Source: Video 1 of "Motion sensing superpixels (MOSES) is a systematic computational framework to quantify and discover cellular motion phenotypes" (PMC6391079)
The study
The authors develop software to measure cell motion in time-lapse films. They test it on co-cultures of human oesophageal epithelial lines, where two cell populations are plated on either side of a removable divider.

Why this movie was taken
It is a same-line comparison, used to check the two dyes. Each panel has one cell line on both sides: left, EPC2 (immortalised normal squamous oesophagus); middle, CP-A (immortalised Barrett's oesophagus, columnar properties); right, OE33 (oesophageal adenocarcinoma). In each, the left population carries a green dye (G, CellTracker Green CMFDA) and the right a red one (R, CellTracker Orange CMRA). The dyes mark which population a cell came from; dye intensity falls as cells divide. The 500 µm wide divider was removed 12 h after seeding, before filming. Widefield or confocal is not stated; 2x or 4x objective, one image per hour, printed clock 0 to 144 h. Scale bar 500 µm. The medium is not stated for this movie (probably 5% serum).

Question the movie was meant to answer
How do two populations of the same line behave after the divider is removed, and does dye colour matter?

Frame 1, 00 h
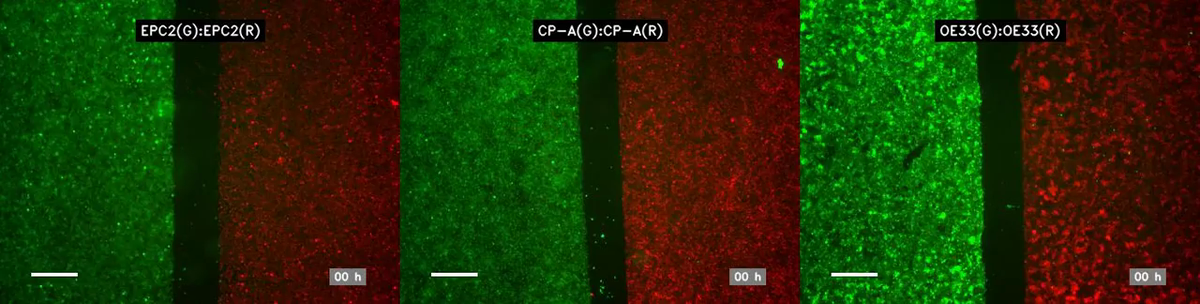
Each panel confronts two populations of one human oesophageal epithelial line: normal squamous EPC2, Barrett's CP-A or adenocarcinoma OE33. Epithelial cells attach to the substrate through integrins and to each other through cadherin junctions. When a sheet gains a free edge, its margin cells typically extend lamellipodia into the space and pull on the cells behind, while division adds more cells. Contact with an opposing sheet normally restrains this advance. Since both sides are the same line, their fronts should behave alike unless density differs or CMFDA or CMRA alters motility. Both dyes are trapped in the cytoplasm and shared between daughters, so they report origin but not junctions, force or cell state.

At 0 h the sheets have not met. Their margins are still nearly straight, as the divider left them, across gaps of roughly 400 to 470 µm, a little under the divider's 500 µm, so edge cells may already have spread slightly. The few specks in the CP-A gap are probably loose cells or debris, and one compact CMFDA-labelled clump lies at the EPC2 margin. EPC2 and CP-A form dense, fairly even layers, whereas OE33 is patchier, with bright clumps among dim areas, most clearly on the CMRA side. That could mean clustered growth, uneven dye uptake or incomplete confluence; dye alone cannot separate these.

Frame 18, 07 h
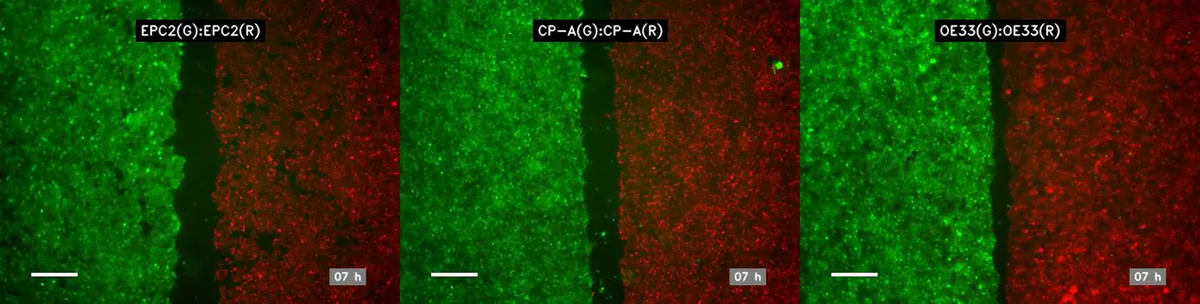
The three lines now diverge after a slow first few hours, with movement picking up from about 4 h. OE33 closes fastest: its two fronts advance almost equally, by about 120 to 140 µm each, cutting the gap from about 415 to 160 µm. The OE33 layers also become more continuous, and a slit in the CMFDA sheet shrinks. Clustered cells are probably flattening and spreading, which supports incomplete spreading at 0 h, though display scaling may exaggerate the evening-out.

CP-A remains cohesive, its fronts creeping forward with shallow waves. EPC2 cells move fastest inside the sheet, at over 20 µm/h, yet each front gains only about 40 µm: margins become scalloped and holes open inside both sheets. Because both dyed populations do this, the tearing seems to belong to the line. EPC2 cells may be pulling on one another harder than their junctions or attachments can hold, although cell loss could also open holes. The round CMFDA-labelled clump is a separate body: in the first hour it shifts about 300 µm across neighbours that hardly move, then slows, so it is probably a loosely attached aggregate lying on the sheet. No fronts have met, so contact cannot explain these differences.

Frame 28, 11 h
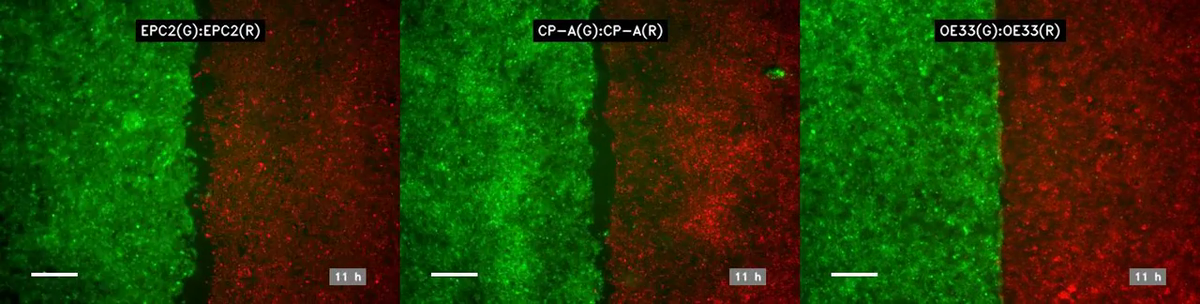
OE33 cells close their gap first: the sheets begin touching at about 9 h and meet along nearly the whole front by 10 to 11 h. The border stays narrow and nearly straight, so there is no broad intermixing yet. The thin line of overlapping dye could be interleaved or overlapping cell edges, or just blur.

EPC2 has shifted from tearing to advancing. Its internal holes close as the fronts move, shrinking the gap to about a third of its 7 h width while cells flow at about 40 µm/h. Such quick resealing in both populations weakens cell loss as the cause and suggests the remaining cells spread and rejoin.

CP-A fronts keep advancing as cohesive sheets, cutting their gap from about 330 to 140 µm. Dye brightens in patches well behind both margins, while the zones nearer the gap dim. Cells there may be flattening as those behind crowd together, though dye brightness is not a density count. The CMFDA front advances somewhat more in EPC2, about 160 against 120 µm, but the two fronts move about equally in CP-A and OE33, so no consistent dye effect emerges.

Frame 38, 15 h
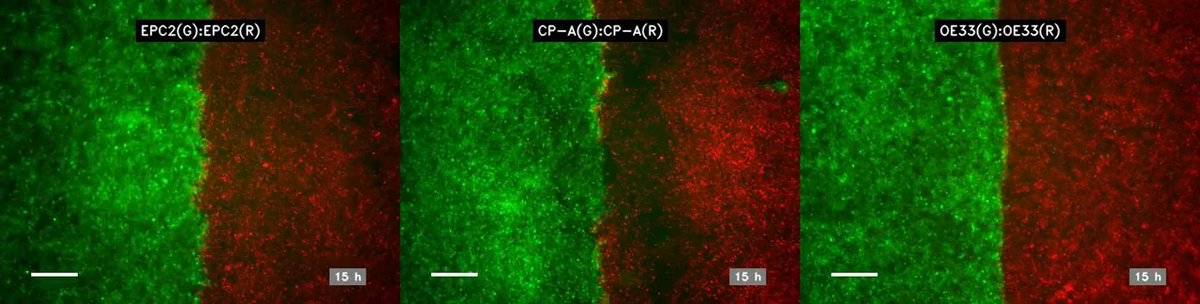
EPC2 and CP-A now largely close their gaps, 3 to 5 h after OE33. EPC2 fronts touch first at protruding points around 12 h, then the pockets between them fill until contact is almost continuous by 14 h. CP-A also joins piecemeal, at separate stretches from about 13 h, with its middle last and perhaps not fully sealed. Mixed CMFDA and CMRA signal forms a narrow, jagged fringe in both, consistent with interdigitating or overlapping edge cells. Neither population penetrates deeply. OE33's older border has barely moved, although CMFDA-labelled cells behind it still approach at about 20 µm/h, so contact halts the border before it quiets the cells.

Tissue behind the fronts keeps rearranging. The EPC2 clump loses its sharp outline while CMFDA fades well behind the front. In CP-A, the dim band behind the CMRA margin widens and bright signal gathers deeper in the sheet. CMRA cells at the margin move toward the border at about 20 µm/h while deeper cells move away as fast, so the band is being stretched thin, which makes local detachment unnecessary though not excluded. CP-A's CMFDA side moves forward as a whole and lacks so sharp a band; local density or a dye effect could explain that.

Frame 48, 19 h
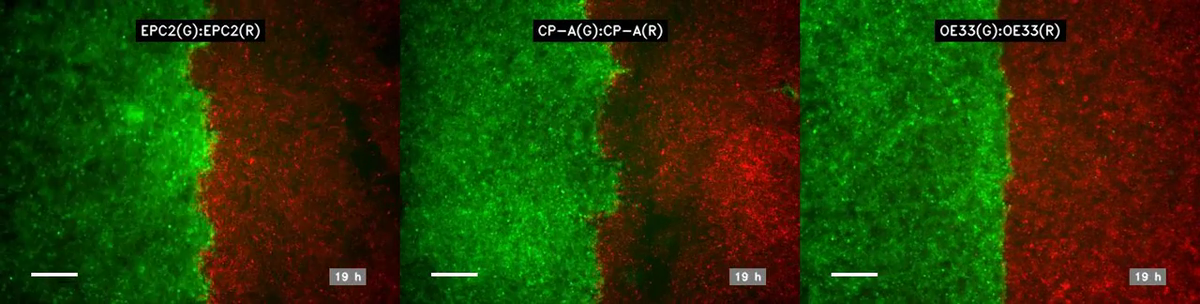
Meeting a neighbour fixes the border long before it quiets the cells. In EPC2, both populations keep flowing toward the closed border at roughly 30 to 50 µm/h while the border itself shifts little, so cells are crowding there from both sides. The bright CMFDA region narrows and gathers behind the border as the sheet farther back dims. A dark opening appears deep in the CMRA sheet from about 16 to 17 h and reaches about 0.2 mm² by 19 h. It lies where the cells are leaving, which favours tearing under tension, though cell loss is possible. The border grows wavier without broad mixing. The EPC2 clump is compact again and stays almost in place as neighbours move past, so it is probably not part of the flowing layer.

OE33's border stays almost fixed while its CMFDA cells still approach at 15 to 20 µm/h and its CMRA cells are nearly still, so the CMFDA side is probably packing up.

CP-A's border becomes stepped as CMFDA-labelled lobes push into the dim CMRA zone, probably because thinly spread cells resist less. CMRA cells move back toward the upper part of that zone and partly refill it, arguing against simple detachment there, but a dark patch persists lower down. With one field per line, local density could explain this asymmetry as readily as dye.

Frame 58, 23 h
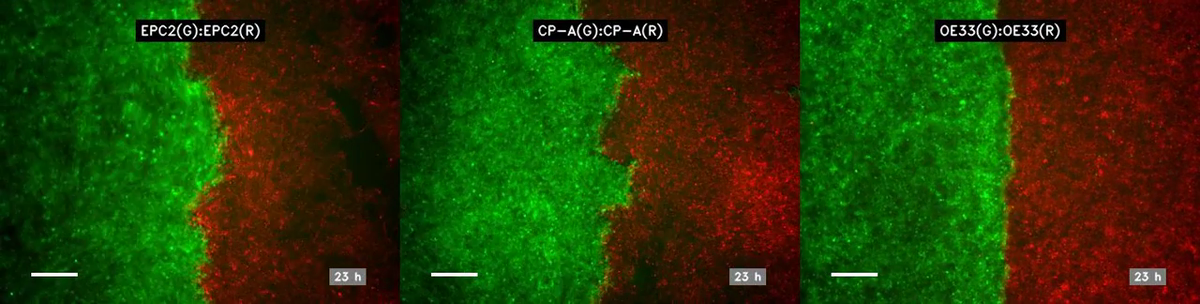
Closed EPC2 and CP-A sheets keep exchanging ground as connected groups, with little mixing. In EPC2, a broad CMFDA-labelled bulge pushes into the CMRA sheet while a CMRA-labelled wedge pushes back beside it, sharpening mainly from about 21 h. This two-way displacement argues against one dye simply conferring an advantage, and local differences in crowding or pull probably drive it. Both sheets are still drawn toward the border, and the opening deep in the CMRA sheet roughly doubles to about 0.4 mm² over these hours, with a thin strand bridging it from about 21 h. That looks like tissue pulled apart under tension, although cell loss is not excluded. The deep CMFDA sheet also darkens locally from about 21 h. The compact clump dims and blurs but remains in place.

In CP-A, CMFDA-labelled lobes advance by about another 100 µm, but the dim CMRA zone partly refills and the dark patch shrinks. CMRA cells from the bright region flow toward the border at up to about 30 µm/h and that region becomes more diffuse, so crowded cells are spreading into thinly covered areas. OE33's border remains almost stationary while its CMFDA cells still approach at about 15 µm/h.

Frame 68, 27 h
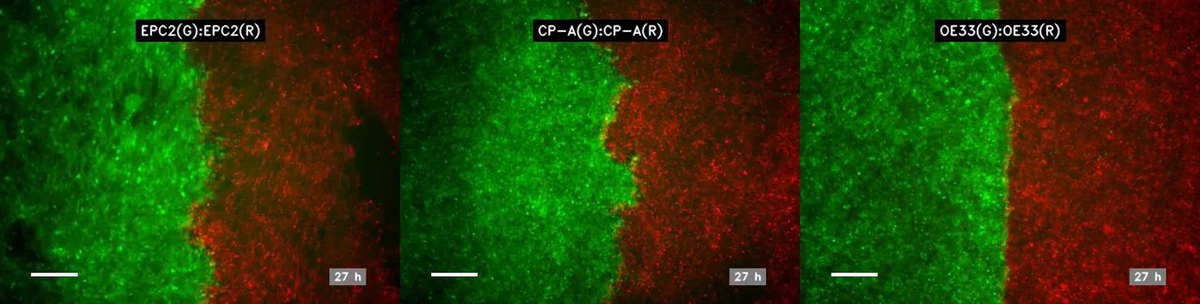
EPC2 sheets change from converging to swirling. CMFDA cells stream one way along the border at up to about 50 µm/h while CMRA cells beyond it stream mostly the opposite way, and both now draw back from the border. Deep CMFDA cells still move forward, so that sheet turns like a large eddy. This shear explains the border better than a simple retreat: the CMFDA bulge shrinks as its foremost part shifts along the border toward the wedge, which becomes blunter.

The sheet is also opening away from the healed border, so closing the gap has not relieved whatever strains it. A hole deep in the CMFDA sheet becomes clear by 25 to 27 h, and a dark halo opens beside the compact clump from about 25 h as cells stream past it while it stays put. The CMRA opening no longer enlarges. Openings in both populations again point to the line rather than the dye. Contractile pulling and shear are probably stretching cells, although detachment remains possible.

In CP-A, the CMRA sheet evens out and the dark patch closes, supporting spreading of crowded cells into thin areas. CMFDA dims far behind the front, while the lower border gains another 100 to 150 µm, so the steps still move. OE33's border holds and its cells slow below 10 µm/h.

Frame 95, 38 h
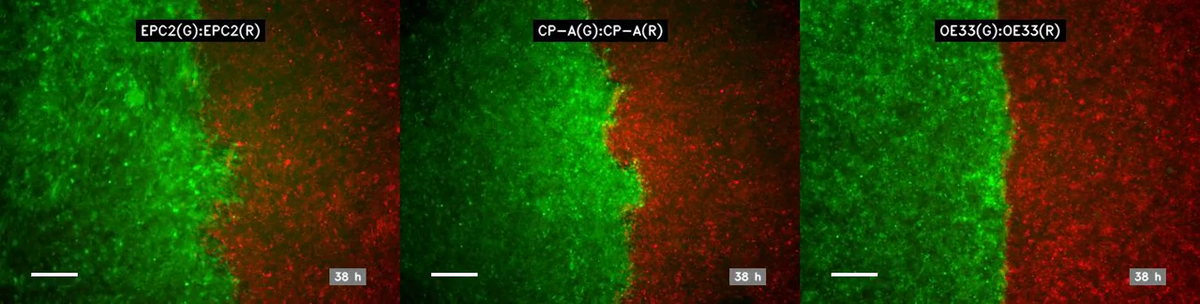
EPC2 repairs one opening and carries the other away, so the tears look like passing failures in a cohesive, moving sheet rather than progressive breakdown. The hole deep in the CMFDA sheet narrows to a slit by 30 h and is filled by 31 to 32 h, within the field. Resealing within hours favours neighbours spreading in over new division. The CMRA opening moves to the field edge and is gone by about 36 h, but cells beside it drift outward at 30 to 40 µm/h, so most of its disappearance is transport out of view and only part can be healing. Streaks nearly parallel to the border, clearest around 30 to 32 h, suggest stretched, aligned cells. Flow along the border in the deep CMFDA sheet then reverses, and the middle and lower CMFDA front gains about 200 to 300 µm. The clump's halo closes and its outline becomes irregular. By 38 h the deep CMFDA sheet dims again without an obvious hole, probably thinning.

CP-A's border advances by up to about 100 µm more and then locks by about 33 h. CMFDA cells just behind it keep gathering until then, while those farther back move away at about 20 µm/h, so the rear is thinning rather than drifting toward the border. OE33's border holds and its cells are almost still. A brighter CMFDA patch behind it from about 34 to 36 h may mark local crowding.

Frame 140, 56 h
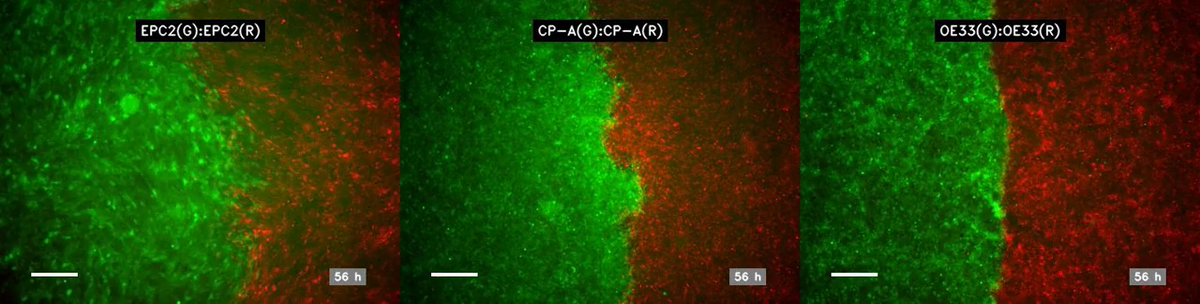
EPC2 still moves as a living sheet long after closure, but no longer tears: no new holes open over these 18 h, although deep cells on both sides now move away from the border at about 30 to 40 µm/h. The sheet therefore seems to take up strain by flowing and stretching, and its speed falls only gradually, to about 30 µm/h. The CMFDA front gains about 200 to 300 µm along much of its border. Elongated cells form streaks in both sheets: by 50 to 56 h those in the CMRA sheet run almost straight away from the border, along the outward flow, and those deep in the CMFDA sheet are less parallel to the border than before. The clump blurs around 41 to 46 h, then rounds up sharply by 53 to 56 h, probably as a cohesive, contractile cluster.

CP-A's stepped border does not move. Its deeper cells still spread away from it until about 50 h, then the whole layer becomes nearly motionless, probably because crowding is now even enough to lock it. A round CMFDA-labelled body becomes distinct behind the border from about 41 h and stays there, perhaps a local pile of cells.

OE33's border holds over most of its length, but its upper part slips about 50 to 120 µm toward the CMFDA side. Both dyes become patchier, probably through uneven dilution or local crowding. Bright CMFDA cells condense at the border beside a small dark spot from about 53 h, perhaps local piling or cell loss.

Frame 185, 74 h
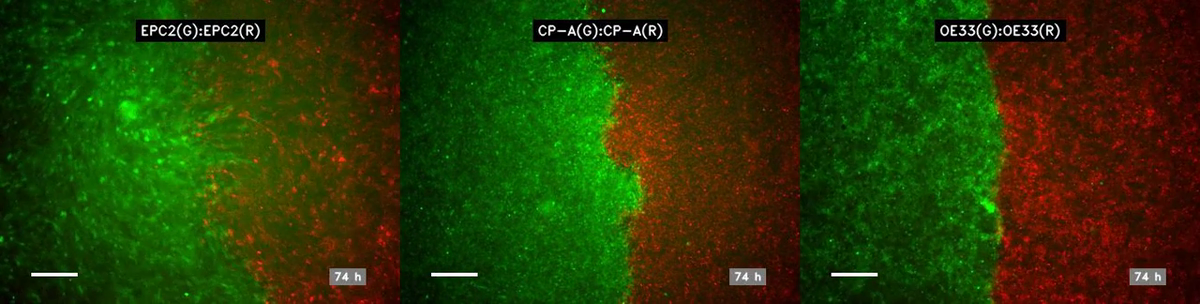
EPC2 keeps flowing without tearing, at about 25 to 30 µm/h, but its flow now runs in opposing directions along the border. CMRA-labelled cells push back roughly 200 to 300 µm through the middle, mainly from about 62 h, while bright CMFDA cells there drift back toward the clump. At the lowest part of the border, the CMFDA front gains perhaps 100 to 200 µm. Such shear suggests tightly coupled neighbours moving as streams, and reversal of the middle's earlier CMFDA gain again argues against a fixed dye advantage. Elongated CMFDA cells still project as streaks into the CMRA sheet, making the border more interleaved. The clump loosens and rounds again but persists almost in place. Haze rises relative to the labelled cells, so faint ones may blur the true border; dilution by division could contribute.

CP-A's layer is now essentially motionless, well under 1 µm/h, and its round CMFDA body stays put, so both the border and the cells behind it are locked.

OE33's border stays sharp, shifting only about 50 µm toward the CMFDA side. Its bright border cells condense into a compact knot by 62 h, with a thin mixed-dye strip beside it, probably local overlap. A dark pocket is distinct again at 74 h, so local piling or cell loss remains unresolved.

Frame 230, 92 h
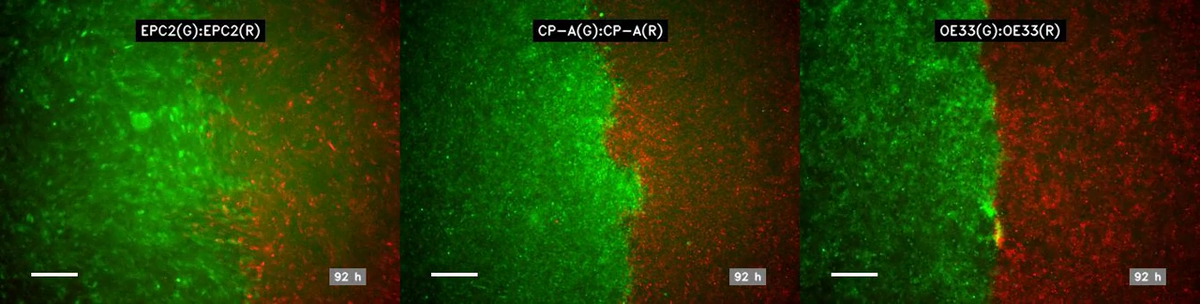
EPC2 cells keep streaming, slowing to about 15 µm/h, but the shear along their border largely reverses. From about 80 h, a CMRA-labelled group in the middle slides along the border and gives back ground, while CMFDA cells re-advance there. Lower down, CMRA cells push in and the CMFDA front loses roughly 100 to 200 µm. Streaks from both populations interleave there, nearly perpendicular to the border, consistent with elongated cells sliding past one another. This second turnover suggests slow, swirling flow in a coupled sheet rather than lasting advantage for either dye. The clump moves about 200 µm in all, most of it in one shift toward the border between about 82 and 86 h, faster than the cells around it, and then becomes a smooth disc. It is therefore probably a cohesive mass lying on or loosely in the sheet rather than being carried by it.

CP-A's layer stays locked, yet its round CMFDA body begins to drift from about 80 h, moving some 150 to 200 µm over cells that do not move. It too is probably a loosely attached mass on top of the sheet.

OE33's border flattens slightly. Its mixed-dye strip condenses and brightens by 86 to 92 h as the dark pocket becomes less distinct, favouring local piling of both populations; dying, compacted cells remain possible.

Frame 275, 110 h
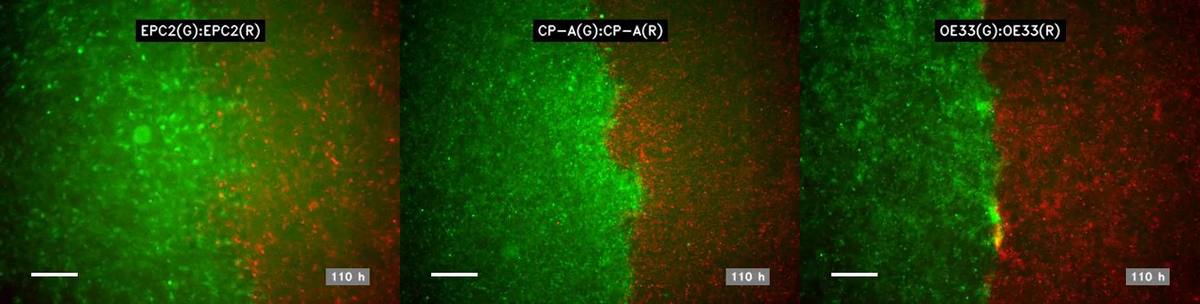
EPC2 quietens: its cells still slide past one another, but at only about 10 µm/h and over shorter distances, as if the sheet is approaching the jammed state in which mature epithelial cells rarely change neighbours (PMC7026004). Some labelled CMRA cells near the border creep one way along it while CMFDA cells opposite barely move or creep the other way, so weak shear persists. The interleaved streaks lower down break up by about 101 h into compact, scattered cells, and both fronts nearly hold. Crowding is probably making elongated cells more compact, though dye dilution could hide their thin extensions. The clump moves steadily, about 170 µm along the border over the interval, and stays smooth and round throughout, which suggests a stable cohesive body.

CP-A's stepped border and the cells behind it remain locked, while the round CMFDA body drifts about 400 µm across them. The contrast shows that this body is not held by the layer beneath.

OE33's border also holds, but the sheets behind it dim and become patchier, most simply through dye dilution. The mixed-dye strip persists, bright CMFDA cells extend along the border above it, and another bright patch appears higher up by 110 h. Local crowding there remains likely, but dying, compacted cells are not excluded.

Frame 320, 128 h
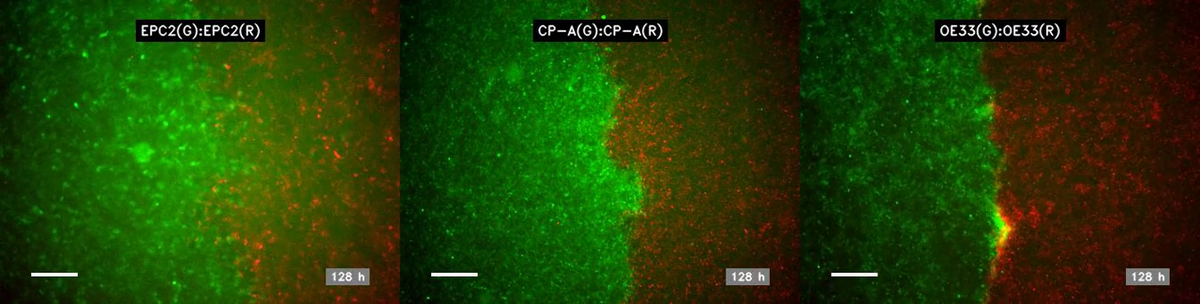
OE33's border finally yields at one point: its mixed-dye strip bends into a wedge whose tip moves roughly 100 µm into the CMRA side. The bend builds gradually and is distinct from about 122 h. CMFDA cells lie inside it and CMRA cells along its outer rim, so both sheets seem to be deforming together rather than invading each other. Crowding behind a held border probably makes the tissue buckle and pile up there, although local contraction could also pull it in. This slow, organised reshaping weakens the idea of merely dying, compacted cells but does not exclude it. Both sheets dim further, probably through dye dilution.

EPC2's sheet is nearly still, its cells moving only about 2 to 4 µm/h. Its clump nevertheless travels about 180 µm along the border past those neighbours, so its motion says little about the sheet. The clump turns irregular from about 122 h, perhaps as its cells spread or reconnect.

CP-A's layer stays locked while its drifting round body glides about 500 µm more and reaches the field edge by about 127 h. A second, fainter round body appears high in the CMFDA sheet at about 125 h. It appears within one hour and then does not move, so it probably settled from above as loose cells rather than growing or piling up in place.

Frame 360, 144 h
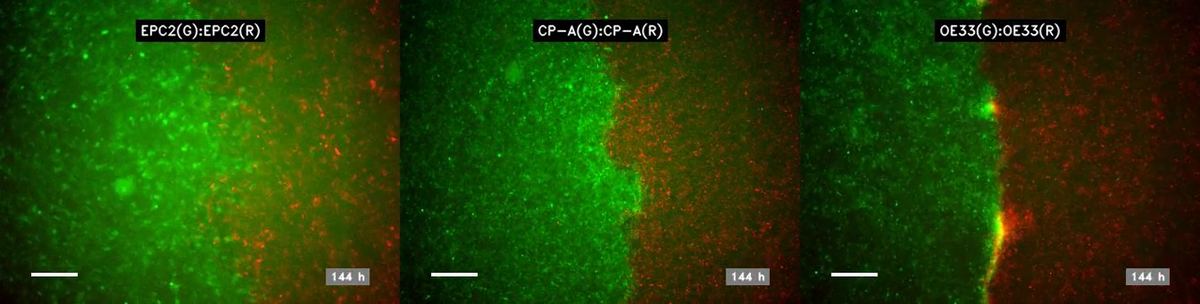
EPC2's sheet has nearly jammed by the end, with labelled cells moving only about 1 to 2 µm/h. Yet the clump travels about 400 µm, along the border and away from it, rounding up again by about 136 h. Because it passes neighbours that hold still, it is probably a multicellular mass gliding over or loosely within the layer. Crowding probably stops the sheet, but differentiation or ageing medium could also slow it.

OE33's wedge becomes blunter as its mixed-dye ridge lengthens along the lower border. A second, compact bright focus strengthens higher up. The border as a whole hardly shifts, so cells are probably piling into a multilayered ridge; diffuse CMRA signal beside it may be out-of-focus, raised tissue. Compacted dying cells remain possible.

CP-A stays locked, and the newly settled round body does not move. Over six days, behaviour differs by line more consistently than by dye, although one field per line cannot exclude small dye effects.

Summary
Each line starts as two cohesive sheets facing a cell-free gap (0 h). Epithelial cells at a free edge typically crawl in and pull followers along. OE33 closes first, by 10 to 11 h, and its border then stays nearly straight, although CMFDA-labelled cells keep packing toward it at about 20 µm/h, slowing below 10 µm/h by 23 to 27 h. EPC2 and CP-A largely close by 14 to 15 h but keep exchanging ground as groups.

EPC2 tears and reseals before closure. Both sheets then keep converging on the closed border and open again behind it (16 to 27 h). The CMFDA opening reseals; the CMRA one is mostly carried out of view. EPC2 then swirls with reversing flow, slowing from about 50 µm/h to 1 to 2 µm/h by 144 h. CP-A spreads crowded cells into thin areas, locks into a stepped border by about 33 h and is motionless throughout by about 56 h. OE33 mainly holds, but mixed-dye material condenses at its border from about 60 h and becomes a ridge by 144 h.

Crowding probably causes the slowing, but differentiation or ageing medium could contribute. Dye reports neither density nor force.

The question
The movie answers the behaviour clearly for these fields. Same-line populations meet without broad invasion, and the border then depends on the line: interleaved in EPC2, stepped in CP-A, nearly straight in OE33 (15, 38, 92 and 144 h).

It answers the dye question only partly. Both dyed populations migrate, tear in EPC2, and gain and lose ground, so neither dye abolishes motility. The EPC2 and CP-A borders end shifted toward the CMRA side, by up to several hundred µm in places, while OE33's stays central or slips toward the CMFDA side (0 versus 144 h). A second EPC2 field with the same dyes in 5% serum (Video 2) ends shifted toward the CMFDA side, which argues against a fixed CMFDA advantage. In MDCK sheets, identical tissues displace each other down density gradients (PMC9276766), so local density is a sufficient explanation. Still, CMFDA lowered metabolic activity in stem cells (PMC6593614), and without a dye swap a modest effect cannot be excluded.

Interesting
1. EPC2 sheets open holes on both sides (7 to 11 h, 16 to 27 h), the second set as tissue flows away from where they open. A second EPC2 field also tears and reseals in 5% serum but not without serum (Video 2). Serum may raise contractility above adhesion. I am confident of the holes, less of the cause. Traction microscopy with E-cadherin imaging, mild myosin inhibition and a death marker would separate tension from cell loss.

2. OE33 builds a mixed-dye ridge at an otherwise held border (92, 144 h). Cells may be piling up where crowded sheets press together. I am confident that signal concentrates there, moderately that it is multilayered. A second OE33 field (Video 6) shows no such ridge over 144 h, so it is a local event rather than a property of the line. Confocal sections with nuclear, caspase and division markers would test piling against compacted dying cells.

3. Round CMFDA-labelled bodies travel hundreds of µm over cells that barely move, in EPC2 (0 to 1 h, 128 to 144 h) and in CP-A (80 to 127 h), and one settles in CP-A within an hour (125 h). They are probably loose multicellular aggregates on top of the layers. I am confident that they move independently, less of what they are. Confocal stacks would show whether they sit on the sheet.

4. CP-A keeps its stepped border for over 100 h (38, 92, 144 h), while EPC2 streams long after closure. CP-A may jam earlier or adhere more firmly. The contrast is clear in these fields, but the mechanism is a guess. Nuclear tracking at matched densities, with junctions weakened or division blocked, would help.

